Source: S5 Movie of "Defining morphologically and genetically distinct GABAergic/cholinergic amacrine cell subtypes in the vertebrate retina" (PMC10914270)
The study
The authors examine GABAergic/cholinergic amacrine cells, a class of retinal interneuron, in larval zebrafish. They remove chosen types of these cells, by CRISPR/Cas9 gene disruption or by a drug-based method, and test vision with the optokinetic reflex, eye movements made in response to a moving pattern.

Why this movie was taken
It is the control for the gene-disruption experiment. The larva is 8 days old, TgBAC(bhlhe23:mNeonGreen), injected as an embryo with Cas9 and scrambled (control) sgRNAs. It is unanaesthetised and embedded in agarose, with the agarose around the rostrum and eyes removed. Drifting gratings are projected on a surrounding cylinder, with 5 s of blank before and after; the grating itself is not seen in the frames shown. Single greyscale view of the head with both eyes; the mNeonGreen reporter is not displayed as a colour. The recording was sampled at 30 frames/s; the playback speed of this file is not stated, and many frames are repeats (about 425 distinct of 1700). No clock is printed. Scale bar 100 µm.

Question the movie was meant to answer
How does each eye of a control larva behave over the course of the visual stimulus test?

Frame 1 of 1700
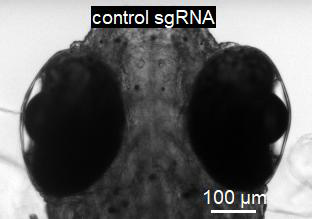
This 8-day-old zebrafish larva holds both eyes in a nearly mirror-image, sideways-facing posture. Each lens bulges laterally from an eye darkened by pigmented epithelium, with clear fluid-filled spaces flanking it beneath the thin cornea. The lens and the eye's long axis therefore report gaze angle, while the head between the eyes serves as the reference.

In zebrafish generally, photoreceptors pass image motion through bipolar cells to retinal ganglion cells, with amacrine cells shaping the signals. Starburst-type amacrine cells, which release GABA and acetylcholine, are known from other vertebrates to inhibit ganglion cells asymmetrically, making them direction-selective. Ganglion cell axons drive the pretectum, which recruits abducens and oculomotor motor neurons. The horizontal rectus muscles then turn the eyes slowly with the pattern, and fast saccades reset them. This reduces image slip on the retina.

The experiment tests whether that reflex needs these amacrine cells. Scrambled sgRNAs should leave the targeted genes intact, so this larva supplies the baseline; the agarose holds the head but leaves the eyes free to turn. The eyes are probably at rest in the opening blank period, although a single frame cannot distinguish resting from moving eyes.

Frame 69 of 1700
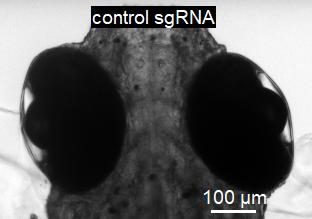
The larva rests its gaze, then turns both eyes together in one abrupt step, of about 20° in one eye and 15–17° in the other. Both lenses keep their positions through most of the interval, which supports the earlier guess that the eyes began at rest. Near its end, one lens swings toward the rostrum while the other swings toward the tail, so both eyes rotate the same way while the head stays still. This is a conjugate turn, not convergence.

In vertebrates generally, such coupling arises because abducens motor neurons pull one eye outward through its lateral rectus, while internuclear neurons excite the opposite oculomotor nucleus, whose medial rectus pulls the other eye inward.

The sudden onset after stillness suggests a spontaneous saccade. The light scattered inside the eyes, which probably comes from the projected display, has not changed when the turn begins, so a response to the pattern appearing is unlikely. The turn shows working eye muscles and binocular coordination, but not yet visual tracking.

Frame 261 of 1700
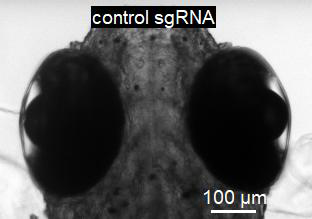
The larva holds both eyes off-centre, then begins its first slow conjugate turn. The more rostrally pointing eye slips only about 2° during the hold; its partner slides back 5–7°, fastest just after the saccade, so gaze-holding is good but not perfect. In larval zebrafish generally, a hindbrain integrator converts a brief saccade command into lasting motor neuron firing, and it is somewhat leaky (PMC6910917).

The light inside the eyes steps up just after the saccade, stays level for about 160 frames, then falls to an intermediate level near frame 229. That sequence fits a bright uniform blank followed by a grating of light and dark bars, though the pattern itself is unseen.

Within a few frames of that fall, the rostral eye starts turning tailward and covers about 11° in 30 frames, while its partner turns rostrally by 6–7°. A gradual turn this soon after the change in light is probably an optokinetic slow phase, with direction-selective retinal signals reaching the eye motor neurons through the pretectum. The softened rostral margin at the end suggests that a fast movement is just starting.

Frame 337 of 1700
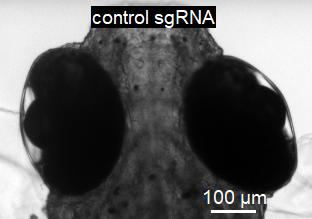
The larva now shows the full sawtooth eye movement expected of the optokinetic reflex. The saccade that was starting carries one eye to nearly 30° rostral; it then rotates gradually tailward by about 20° over some 60 frames and jumps rostrally again to almost the same angle. Its partner makes opposite movements about two-thirds to three-quarters as large, so the turn is conjugate but unequal, perhaps because the two eyes receive unequal visual drive.

The slow phase probably reflects direction-selective retinal signals driving the pretectum and ocular motor neurons. The reset is probably a burst from hindbrain saccade neurons that returns the eyes to usable range.

Passive drift toward rest is an unlikely explanation. At the same off-centre angles, this eye now moves roughly twenty times faster than it slipped during the earlier hold. Some recoil may still help, since the turn slows by about a third as it approaches the sideways posture. The unseen grating leaves the visual cause inferred.

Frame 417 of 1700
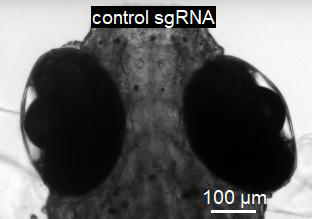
The larva repeats the same slow-fast cycle, which strengthens the case for an optokinetic reflex. The more mobile eye begins with its lens about 30° rostral and rotates smoothly tailward almost to the sideways posture, losing only about a quarter of its speed on the way. It then snaps back nearly to its starting angle. Its partner turns rostrally by a little over half as much and resets tailward with it, so both eyes are driven and the asymmetry is one of size.

The consistent reset suggests that saccade neurons in the hindbrain are repeatedly returning the eyes against a steady turning drive.

The modest slowing could mean that elastic recoil, which helps an eye returning toward rest, fades as the eye nears it, or that gaze-holding neurons leak slightly. Neither can be the main cause, because the earlier off-centre hold hardly slipped. In zebrafish, temporal-to-nasal motion usually gives the faster slow phase (PMC6910917), yet this eye moves more while turning tailward, so that preference alone does not explain the asymmetry.

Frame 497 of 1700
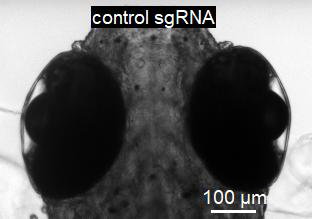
The larva makes another slow conjugate turn, interrupted only by a small hitch. The more mobile eye rotates tailward from its rostral angle at a nearly constant rate, slips about 3° back toward the rostrum late in the turn, then resumes and ends closer to the sideways posture. The hitch has the direction of the earlier resets, so it is probably a miniature one from the hindbrain saccade neurons, although a brief lapse in visual drive is possible.

The partner turns rostrally over the same period by about three-fifths as much. It moves quickly at first, slows, and ends several degrees rostral of the angle it held at the start of the movie. Elastic recoil or a leaky gaze-holding command could carry it back to rest but not beyond, so its medial rectus is probably being actively recruited. Its slowing fits increasing elastic resistance on the far side of rest.

The repeated cycle still fits optokinetic slow phases, with direction-selective signals probably reaching the ocular motor neurons through the pretectum.

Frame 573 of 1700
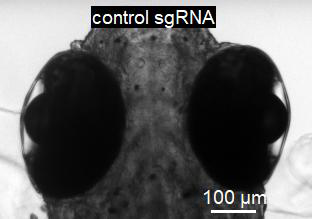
The larva resets its gaze, begins one more slow phase, then reverses direction smoothly, so the motion it sees has probably switched. After a fast rostral reset of about 18°, the more mobile eye turns tailward for some 30 frames at the usual rate. At about frame 535, still well rostral of sideways, it stops and turns rostrally at a similar speed. No saccade separates the two turns. Its partner reverses at the same moment, from rostral to tailward, so the change is in the shared command.

The new slow phase carries the mobile eye away from rest, back to about 25° rostral. Elastic recoil and leaky gaze-holding both act toward rest and cannot produce that. Direction-selective retinal signals for the opposite motion are probably now dominating the pretectal drive and recruiting the medial rectus of this eye.

At the end, the mobile eye swings tailward by about 25° within a few frames, with its partner turning rostrally by about 9°. This is opposite to every earlier reset, as expected if hindbrain saccade neurons now oppose the reversed slow phase.

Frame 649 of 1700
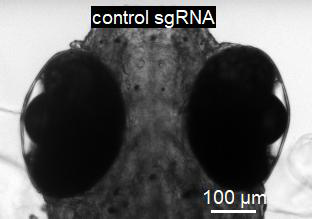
The larva completes a full slow-fast cycle in the reversed direction, which confirms the switch. The more mobile eye starts sideways and turns steadily rostrally by about 25°, then flicks back tailward to its starting angle. The slow turn carries it away from the resting posture without losing speed, so elastic recoil or a leaky gaze-holding command cannot drive it. Retinal direction-selective signals are probably still reporting the opposite motion, and hindbrain saccade neurons are firing resets the other way.

The partner turns tailward by about 10° in the same period and is reset rostrally with the mobile eye, so the command is conjugate although the partner covers only about two-fifths of the angle. Stronger temporal-to-nasal drive in zebrafish fits that difference, since the mobile eye is now the one turning nasally. The same eye also dominated in the opposite direction, when its partner moved by a larger fraction. A side-specific limit, perhaps motor or from residual agarose, is therefore probably combined with a nasal preference.

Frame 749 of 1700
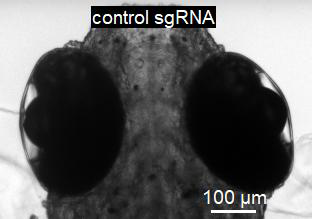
The larva completes another optokinetic-like cycle in the reversed direction and is well into the next. The more mobile eye turns steadily from just tailward of sideways to a clearly rostral angle, returns tailward part of the way, then turns rostrally again to end slightly farther out. Two successive slow turns away from rest need active muscle force, so elastic recoil cannot explain them. Direction-selective visual drive through the pretectum remains the likely source, presumably acting on the medial rectus of this eye.

The reset recovers only about 13° of the preceding 23°. It also takes roughly ten frames, where earlier resets were largely over within three to six. Hindbrain saccade neurons thus seem to return gaze to a usable range rather than to one fixed angle, and this weaker, slower command may have been a small saccade or two in succession.

The partner follows the same rhythm, turning tailward and resetting rostrally at about half the amplitude, so conjugate commands reach both eyes, and any side-specific limit reduces movement without blocking it.

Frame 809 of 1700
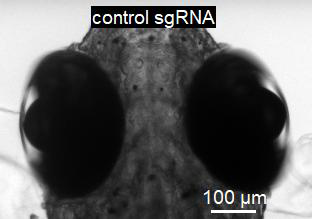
The larva completes another full cycle in the reversed direction, and the frames catch its second reset in progress. The more mobile eye begins well rostral and flicks about 12° tailward. A few frames later the head and both eyes blur together for a moment near frame 760, so the larva has probably made a brief swim attempt or jaw movement; the eye's angle is nearly unchanged afterwards. It then turns steadily rostrally to about 31°, several degrees beyond where it began the interval. At the end both eyes smear while the head between them stays sharp, so this last movement is eye rotation rather than body movement.

The simultaneous smear supports a shared hindbrain command. Burst neurons probably drive abducens motor and internuclear neurons together, interrupting the slow pursuit in both eyes. The partner turns less, so the asymmetry affects fast as well as slow movements. That fits a limit in the muscles or mounting better than unequal retinal drive alone.

The repeated slow turns away from rest suggest sustained motion drive, probably from direction-selective retinal signals, with no obvious fading yet.

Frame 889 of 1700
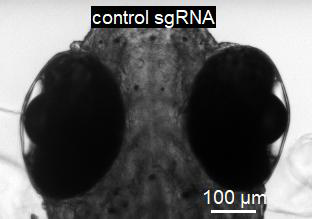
The larva finishes its reset, makes one short slow turn, then reverses direction smoothly, so the motion drive has probably switched again. The more mobile eye lands close to sideways, rotates rostrally by about 13°, then turns back tailward over some 40 frames from about frame 850. No saccade marks the turnaround, unlike the blurred reset that opened the interval. The first reversal came about 310 frames earlier, so a timed stimulus is a better explanation than a whim of the larva.

In the mobile eye alone, this could be recoil or a leaky gaze-holding command after the motion stopped. It moves far faster than gaze slipped during the opening hold, however, and the partner argues against it too. The partner turns rostrally at the same time, by about two-thirds as much, and ends 2–3° past its resting angle. Its medial rectus is probably being actively recruited by direction-selective signals for the original direction. Repeated cycles in this direction would confirm a stimulus reversal.

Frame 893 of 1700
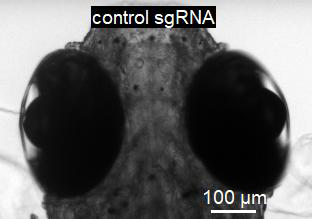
The larva fires a saccadic reset in the direction expected after a stimulus reversal, which strengthens the previous note's reading. The more mobile eye had been turning slowly tailward; within this very short interval it jumps rostrally by at least 15°, and its outline is smeared while the head stays sharp. Its partner swings tailward at the same time, by about half as much. This matches the resets of the first direction and is opposite to the tailward flicks of the reversed one.

Hindbrain burst neurons have probably interrupted the slow phase, recruiting the medial rectus of the mobile eye and the lateral rectus of its partner together. A mere stop in motion, with the eyes recoiling to rest, would not require this active jump away from the sideways posture, although a spontaneous saccade remains possible. The blur means the turn was probably unfinished, so its full size is unknown. A smooth tailward turn next would confirm the reversal.

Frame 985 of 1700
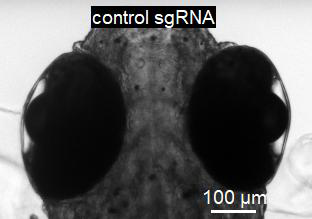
The larva follows its reset with the smooth tailward turn predicted for a stimulus reversal, so the original motion direction has probably returned. The saccade in the mobile eye carries on past the blurred moment to about 30° rostral. The eye then rotates steadily tailward, pauses for some 20 frames on the way, and resumes until it is almost sideways, with no full reset in between.

Recoil or leaky gaze-holding could help this eye, since it is returning toward rest. The partner is more informative. It turns rostrally throughout, fast at first and more slowly later, and ends 5–6° rostral of its resting angle. Recoil should weaken near rest and cannot carry an eye past it, so the partner's medial rectus is probably being actively driven. This is the temporal-to-nasal direction for the partner, which usually drives a zebrafish eye best (PMC6910917). Direction-selective retinal signals acting through the pretectum are the likely source, implying that this control larva can track motion both ways.

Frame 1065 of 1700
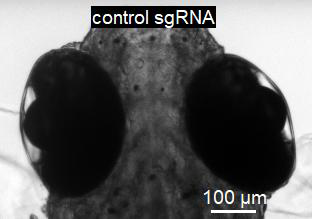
The larva completes a full slow-fast cycle and begins another, giving the repeated resets that an earlier note asked for to support a stimulus reversal. The mobile eye jumps rostrally from nearly sideways, turns smoothly tailward, then jumps rostrally again to almost the same angle. Its partner makes smaller opposite movements, turning slowly rostrally and resetting tailward. Hindbrain burst neurons are therefore probably interrupting a continuing conjugate drive, most likely supplied by direction-selective retinal signals through the pretectum.

The second reset comes before the mobile eye has turned quite as far tailward as it had before the first, and after a shorter wait than the preceding cycle. Saccade onset thus seems not to be tied to one fixed eye angle or interval, although the two landing angles are similar. The slow phase again weakens near the sideways posture, so elastic recoil or leaky gaze-holding may still contribute. Neither alone readily explains why both eyes keep resetting in the same direction.

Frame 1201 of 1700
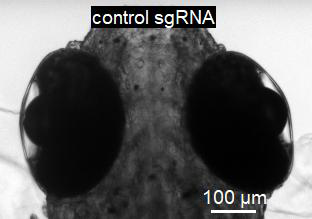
The larva finishes one slow phase, hesitates, then turns smoothly the other way, so the motion drive has probably reversed for a third time. The mobile eye rotates tailward from its rostral reset angle, then creeps on with two hitches of 2–3° back toward the rostrum, probably miniature resets, and reaches nearly sideways. At about frame 1160 it starts turning rostrally, at a steady rate from the outset, and gains about 15°. This reversal again follows the previous one by about 310 frames, which fits a stimulus that alternates on a fixed schedule.

Now the mobile eye is the informative one: it moves away from rest without slowing, which recoil or a leaky gaze-holding command cannot explain. Its medial rectus is probably being recruited as pretectal drive passes from one set of direction-selective retinal signals to the opposing set. The partner first turns rostrally until it is 5–6° past its resting angle, then reverses with the mobile eye and turns tailward by about 9°. Tailward resets should follow if this direction continues.

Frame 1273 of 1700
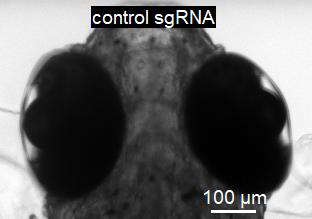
The larva makes the tailward reset predicted after the third reversal, then resumes turning the other way, so both phases of the reflex now fit this direction. The mobile eye jumps about 17° from a rostral angle to nearly sideways early on, then rotates rostrally and regains all the lost angle, apart from one small tailward slip of about 3° partway. This second slow turn away from rest needs active medial rectus force, probably maintained by direction-selective retinal signals through the pretectum. The partner turns tailward by about half as much.

The final moment looks different from the earlier resets. The mobile eye is again clearly rostral, but the head tissue has shifted and softened too, and the partner's rostral rim is doubled. The larva has probably begun a swim attempt or a jaw movement, with trunk or cranial muscles tugging the head against the agarose. A saccade could coincide, but with the head itself moving, the last change in eye angle cannot be credited to visual tracking alone.

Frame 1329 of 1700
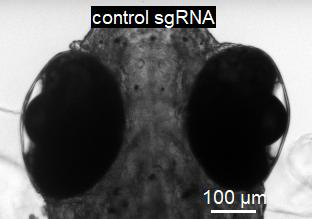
The larva jerks its head from side to side, then makes a slow rostral turn and another tailward reset, so the reflex continues in the third-reversal direction. The whole head swings about 20 µm one way and then the other within a few frames and settles back, as expected of a tail beat or swim attempt against the agarose. By the time the head is sharp again, the mobile eye has already moved about 17° tailward, to nearly sideways. It then turns rostrally by roughly 10° before jumping tailward slightly beyond sideways. The partner resets rostrally by about 12° in that jump, so the command is again conjugate.

The first reset occurs during the head jerk, so one motor event may have triggered both. Larval zebrafish do coordinate conjugate saccades with swims, although their largest ones usually occur without body movement (PMC7618497). The second reset, with the head still, fits that rule.

That second jump exceeds the slow turn before it. Hindbrain burst neurons probably carry the eye past rest, giving the continuing visual drive more range, presumably through lateral rectus contraction in the mobile eye.

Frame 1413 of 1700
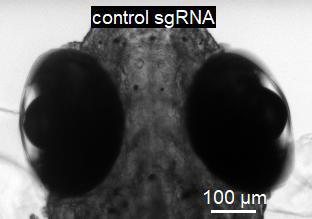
The larva makes its longest clean slow phase: the mobile eye turns smoothly through its resting posture and keeps going. It starts just tailward of sideways and rotates rostrally by about 27° to a clearly rostral angle. It does not stall near sideways, and the last part is faster than the first. Recoil or a leaky gaze-holding command could help only up to rest, so the medial rectus is probably being pulled on actively throughout. The likely drive is direction-selective retinal signals reaching the motor neurons through the pretectum. The partner turns tailward the whole time, by about half as much, ending well tailward of its resting angle, so its lateral rectus is probably being driven too.

At the end both eyes smear while the head stays sharp, so hindbrain burst neurons have probably fired a saccade in both, with no swim attempt needed. The blur shows the range swept rather than its direction, but the rhythm predicts a tailward reset, just beginning.

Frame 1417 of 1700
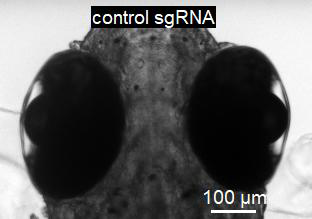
The larva completes the tailward reset that the last note predicted, so the blur there was indeed a saccade caught under way. The mobile eye jumps from its rostral angle to nearly sideways, by very roughly 20°, undoing most of the preceding slow turn. Its partner swings rostrally by about half as much. Both outlines are sharp again and the head has not moved, so the eyes have essentially landed within this very short interval and no swim attempt is needed to explain the jump.

Both eyes are returning toward the angles they held at the start of the movie, so elastic recoil could help both of them. It is unlikely to be the cause: eyes held off-centre earlier stayed there, and this jump is many times faster than any slip seen then. Hindbrain burst neurons probably fire abducens motor neurons to the mobile eye's lateral rectus, while internuclear neurons recruit the partner's medial rectus. The reset restores turning range; a renewed rostral turn of the mobile eye would show that the motion drive persists.

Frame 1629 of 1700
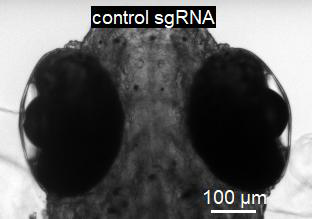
The larva makes the renewed rostral turn expected after its reset, then falls quiet as the stimulus apparently ends. The mobile eye rotates smoothly from nearly sideways to about 20° rostral, away from rest, while its partner turns tailward by roughly half as much. Near frame 1468 the light scattered inside the eyes drops, and the turn dies away within some 20 frames, adding only about 3°. Visual drive therefore probably outlasted the saccade and stopped with the display. The light returns near 1534 at the level seen before the first slow turn, probably the closing blank.

Gaze stays off-centre, with the mobile eye slipping back by about 6° in all and its partner by less. Pretectal drive has presumably faded, while hindbrain integrator neurons keep the medial rectus active. The drift fits a slightly leaky integrator plus orbital recoil.

At similar angles, the slow phases were about eight times faster than this slip, so leak is unlikely to explain them. The short run-on after the light fell suggests that little stored motion signal persists.

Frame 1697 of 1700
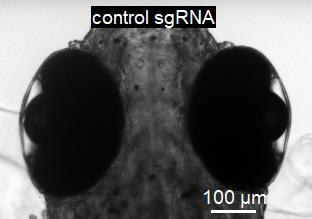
The larva makes one quick conjugate turn back toward the mirror-image posture, then nearly holds its gaze there to the end. The mobile eye swings tailward by about 13° early on and its partner turns rostrally by about 8°; both then creep 2–4° back the other way. This step and hold resembles the opening quiet period. The light inside the eyes does not change at the turn, so it fits a spontaneous saccade in the closing blank: hindbrain burst neurons probably supply the jump, and integrator neurons reset their firing to hold the new angle. The creep is probably a small mismatch between the two.

Recoil could help the mobile eye, which moves toward rest, but the partner passes its opening angle by a few degrees. A leaky integrator alone would predict a gradual slide, and the preceding off-centre hold showed little drift. A late reset from residual motion drive is possible, but no slow phase follows.

Overall, both eyes of this control larva made repeated slow-fast cycles with apparent reversals, always unequally. That implies working direction-selective pathways, although their dependence on the amacrine cells must come from comparison with disrupted larvae.

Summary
Times are frame numbers. In zebrafish, retinal direction-selective signals reach the pretectum, which drives eye motor neurons to turn the eyes with a moving pattern; hindbrain burst neurons fire resetting saccades. This larva rested, made a conjugate saccade just before frame 69, then held gaze off-centre until about 229.

From about 229 the more mobile eye cycled between slow tailward turns and rapid rostral resets. Slow phases reversed smoothly near 535, 850 and 1160 and stopped near 1468, giving four runs of about 310 frames in alternating directions. The partner eye moved oppositely, at about three-fifths of the speed. Brief head jerks interrupted tracking near 760 and 1273–1279.

Light scattered in the eyes changed level at 229 and 1468, which probably marks the grating's start and end. Gaze then stayed off-centre, slipping slowly, until one quick step near 1633, and held to 1697, with integrator neurons probably sustaining it.

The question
The movie answers this largely. Both eyes of this control larva made repeated, conjugate slow-fast cycles: about 229–535 in the first direction, 535–850 in the second, 850–1160 back in the first and 1160–1468 in the second again. The mobile eye's slow phases ran at about 30–40° per 100 frames, roughly twenty times faster than it slipped at the same angles in the opening hold. Tracking is best supported where the mobile eye turned away from rest (535–850, 1160–1468) and where the partner passed its resting angle (near 497, 889 and 985). The even spacing of the reversals and their fit to the light changes suggest a timed stimulus. Bright, steady periods of about 160 frames before and after are probably the 5 s blanks; if so, each direction lasted about 10 s.

The movie does not show the grating, so its direction and speed, and therefore gain, remain unknown. One control larva also cannot show what the amacrine cells contribute.

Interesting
1. The eyes moved unequally in both directions, during slow turns and resets. The partner's share was somewhat larger when it turned nasally (about 0.65) than temporally (about 0.54), which fits the known temporal-to-nasal preference (PMC6910917) added to a constant bias. In the study's untreated control for the drug experiment the opposite eye was the more mobile, so the bias probably belongs to the individual or its mounting. Remounting the larva and testing each eye alone would separate these.

2. During the head jerk at 1273–1279 the mobile eye reset tailward by about 17°. Swims and conjugate saccades are coordinated in larval zebrafish (PMC7618497). I am confident of the coincidence but not of the link: the smaller jerk near 760 came a few frames after a reset. Recording tail motor nerves with eye position over many events would test it.

3. When the light fell near 1468, the slow turn ran on by only about 3°, then gaze slipped back about 6° by 1629. The integrator may be only slightly leaky, with little stored motion signal. Confidence is moderate, because stimulus offset is inferred from the light. Measuring drift in darkness after saccades, and after gratings of different durations, would separate the two.

